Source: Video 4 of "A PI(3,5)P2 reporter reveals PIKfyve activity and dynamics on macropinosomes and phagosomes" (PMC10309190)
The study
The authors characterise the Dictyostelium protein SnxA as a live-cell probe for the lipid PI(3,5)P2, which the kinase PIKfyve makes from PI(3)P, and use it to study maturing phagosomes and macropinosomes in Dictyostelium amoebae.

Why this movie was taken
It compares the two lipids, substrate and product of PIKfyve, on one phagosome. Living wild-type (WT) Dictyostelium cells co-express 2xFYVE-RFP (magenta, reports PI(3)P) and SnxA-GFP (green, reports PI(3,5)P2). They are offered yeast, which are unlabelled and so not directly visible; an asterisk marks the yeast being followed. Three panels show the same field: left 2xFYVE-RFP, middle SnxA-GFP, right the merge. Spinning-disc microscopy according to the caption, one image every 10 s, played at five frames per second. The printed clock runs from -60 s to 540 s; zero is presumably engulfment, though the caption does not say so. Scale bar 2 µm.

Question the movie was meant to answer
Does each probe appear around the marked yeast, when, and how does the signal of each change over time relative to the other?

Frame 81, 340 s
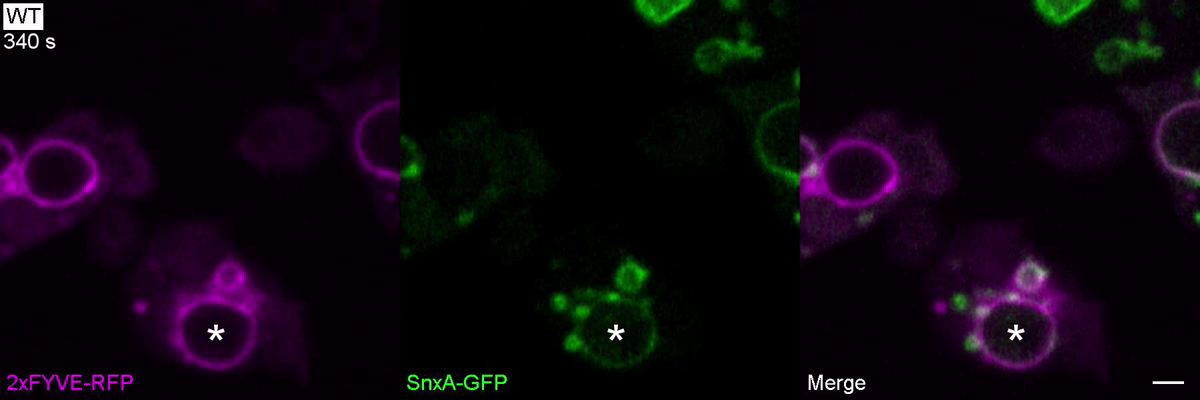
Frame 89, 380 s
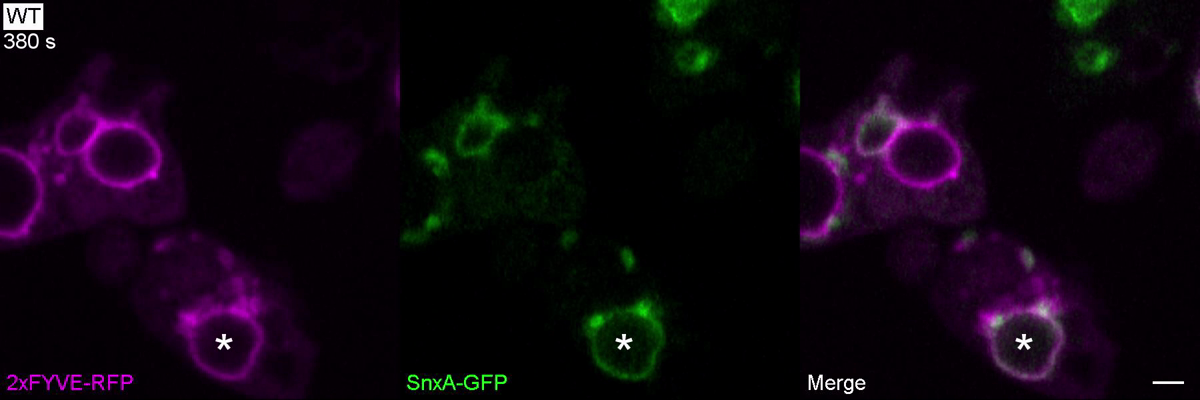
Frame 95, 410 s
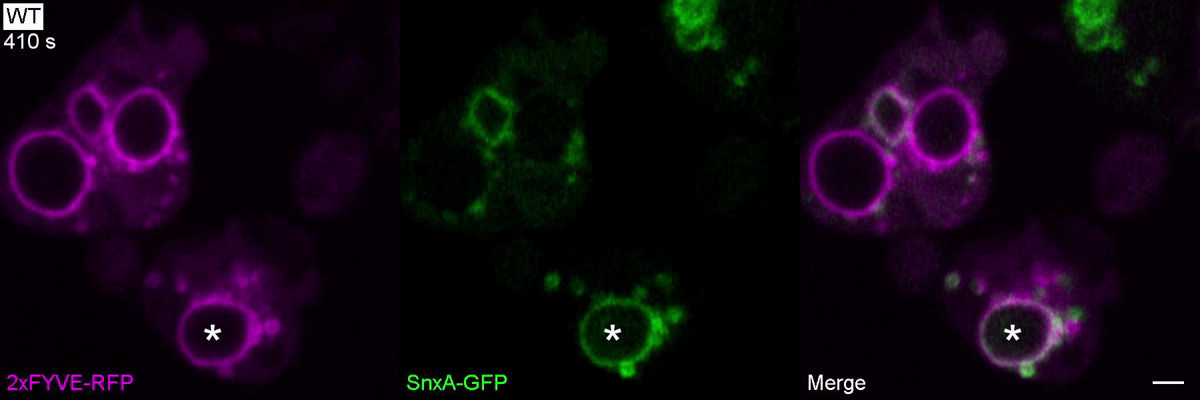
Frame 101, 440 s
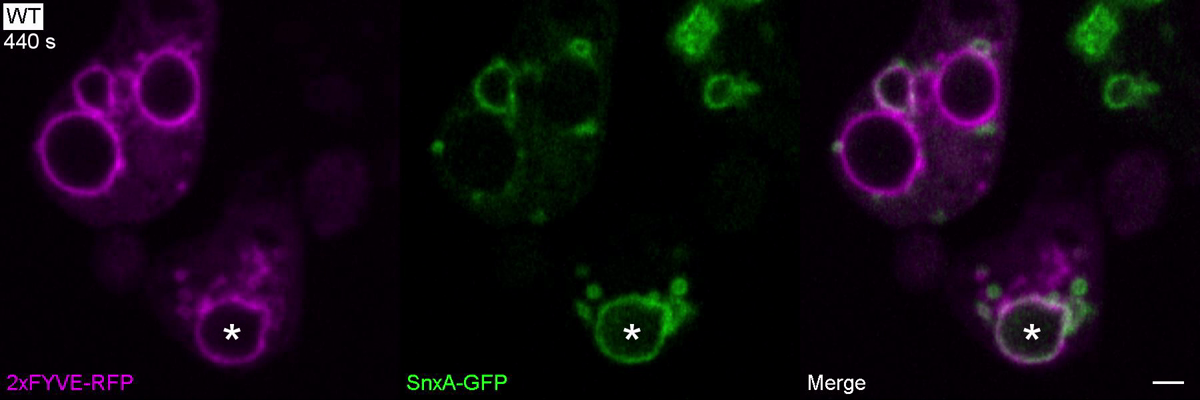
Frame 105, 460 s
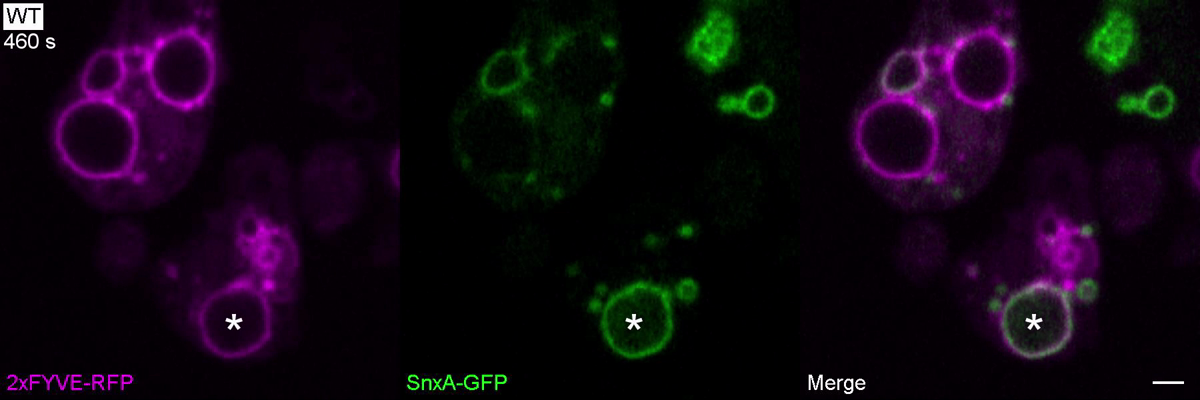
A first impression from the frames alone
Compartments touching one another in one cytoplasm hold different lipid identities, and only one of two similar ones starts to gain PI(3,5)P2. One large compartment keeps a bright 2xFYVE rim with no continuous SnxA from about 330 s to 540 s. The larger one, in view from about 380 s, gains a faint, nearly complete SnxA outline from about 520 s. A smaller compartment carrying both lipids lies against them throughout, and SnxA vesicles dock on both. A shared cytoplasm and shared probe pool therefore do not set the timing, and neither does contact with SnxA-positive membrane. Established work places PIKfyve on phagosomes in an early window. The inference is a compartment-intrinsic trigger, such as age, cargo, membrane area or local PIKfyve activation. The ages of these compartments are unknown because they entered view already formed.

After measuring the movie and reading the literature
Neighbouring phagosomes in one amoeba mature on separate schedules
Inside a single amoeba, one of two large food compartments began to collect the lipid PI(3,5)P2 while the other stayed without it, most simply because they were swallowed at different times.

What could not be tested comes first: A and B were never seen to form, there is no z-stack, and PIKfyve is not visible here. The cause of their difference is inferred.

The divergence itself is real, in one cell. Two large PI(3)P-rimmed compartments lie in what looks like one cytoplasm. Rims fitted on the 2xFYVE channel show that A never exceeds the surrounding cytosol by more than 1 unit at 23 time points, apart from docked puncta. B is equally negative at 400-500 s, then gains a faint, nearly complete rim: 19-48% of its arc above cytosol before, 75-86% at 520-540 s, with 2xFYVE unchanged. The asterisked phagosome, measured identically, rises steadily, so the method detects a true gain. B's onset rests on four time points.

The claim about contact fails. The small dual-lipid compartment is within 5 px of A only at 400-420 s and 19-62 px away afterwards; it rests on B without a break from 470 s, some 40 s before B converts. Docked SnxA is equal on the two until 480 s and three times higher on B at 490-510 s. So a shared cytoplasm does not set the timing, but contact with SnxA-positive membrane may help to. What can be kept is that docking alone is not sufficient, because A has puncta in 22 of 23 frames.

Different age is still the ordinary reading. Among cells with two large compartments, PIKfyve and a probe, 4 of 4 checked were out of step. Uptake order is visible in two, and the first-swallowed yeast converted first in both. In Video 7 the first yeast's ring reaches 1.7 times cytosol at 90 s and the second's 1.8 at 230 s, after a later entry and later PIKfyve gathering. In Video 3 the first reaches 2.3 while the second is near 1.

Some measurements speak against age alone. A's negative period of at least 220 s is no shorter than the asterisked lag; Video 7's second yeast lags longer than its first; Video 3's second reaches only 1.15-1.39 by 660 s. These hint at competition between phagosomes, but two cells without a single-yeast control cannot show it.

That phagosomes in one cell mature autonomously is stated for macrophages (PMC9512794), and docking before the rim is reported in Dictyostelium (PMC13143211). The source paper times phagosomes singly and displays unequal neighbours in Fig. S4G, and perhaps Fig. 4F, without comment. What is new is small: unequal neighbours for this lipid, seen live.

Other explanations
1. Local delivery from SnxA-positive membrane sets which compartment converts (about 18%; may be a step of the same programme). For: the small dual-lipid compartment rests on B for 40 s before onset and has left A; docked SnxA is equal on both to 480 s but threefold higher on B at 490-510 s, just before the full rim; PMC13143211 reports such docking before the rim. Against: A carries puncta in 22 of 23 frames and touched the small compartment at 400-420 s without converting; some of B's extra docked signal may be its own rim. Untested: fusion.
2. Focus (about 4%): A's radius falls about 33 to 31 px and its 2xFYVE about 140 to 112 after 470 s. But A was negative at full radius at 340-470 s, and B's radius is steady.
3. Two cells, not one (about 4%): no boundary visible between them; no z-stack.
4. Size or cargo (about 3%): the asterisked phagosome (about 4.5 µm) converts at the size of A (about 4.4 µm). Cargo is not visible.
5. A is late and has already lost PI(3,5)P2 (about 1%): A remains PI(3)P-bright, and SnxA lasts 23 min on average (Fig. 4G).

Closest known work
PMC9512794 (opened in passages; nearest for the principle): states that each phagosome matures autonomously with distinct kinetics even in the same cell, and shows acidification and lysosome-fusion rates differing within a cell. Differs: macrophages, not PI(3,5)P2.
PMC13143211 (opened; nearest for the mechanism): SnxA vesicles, many of them macropinosomes, cluster on Dictyostelium phagosomes seconds before these acquire SnxA, and fusion needs PIKfyve. Differs: no pairwise comparison in the passages read.
PMC10309190 (source, opened): same probes and single-phagosome timing. Differs: no comparison of neighbours in the passages read.
PMC3260314, PMC12444860: search openings only, not opened.
Left as new: only the live display, for this lipid, of neighbours in one cell out of step.

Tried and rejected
Mean rim signal is dominated by docked vesicles, so median and lower quartile were used. The first V7 segmentation merged cell and yeast; subtracting the probe channel fixed it. Compartment C's fit at 320 s (fit 0.26) was discarded. The small compartment's segmentation is poor at 400 and 450 s (small area, 33 and 21 px from B) and merged with neighbours at 510 s. Whether the upper cell of 0-110 s is the later left-hand cell, which would date A or B, could not be told. Rejected: the first reader's claim that the small compartment lies against both throughout, and my first draft's statements that V3's second yeast stayed at cytosol level and that the divergence needed no help from contact.

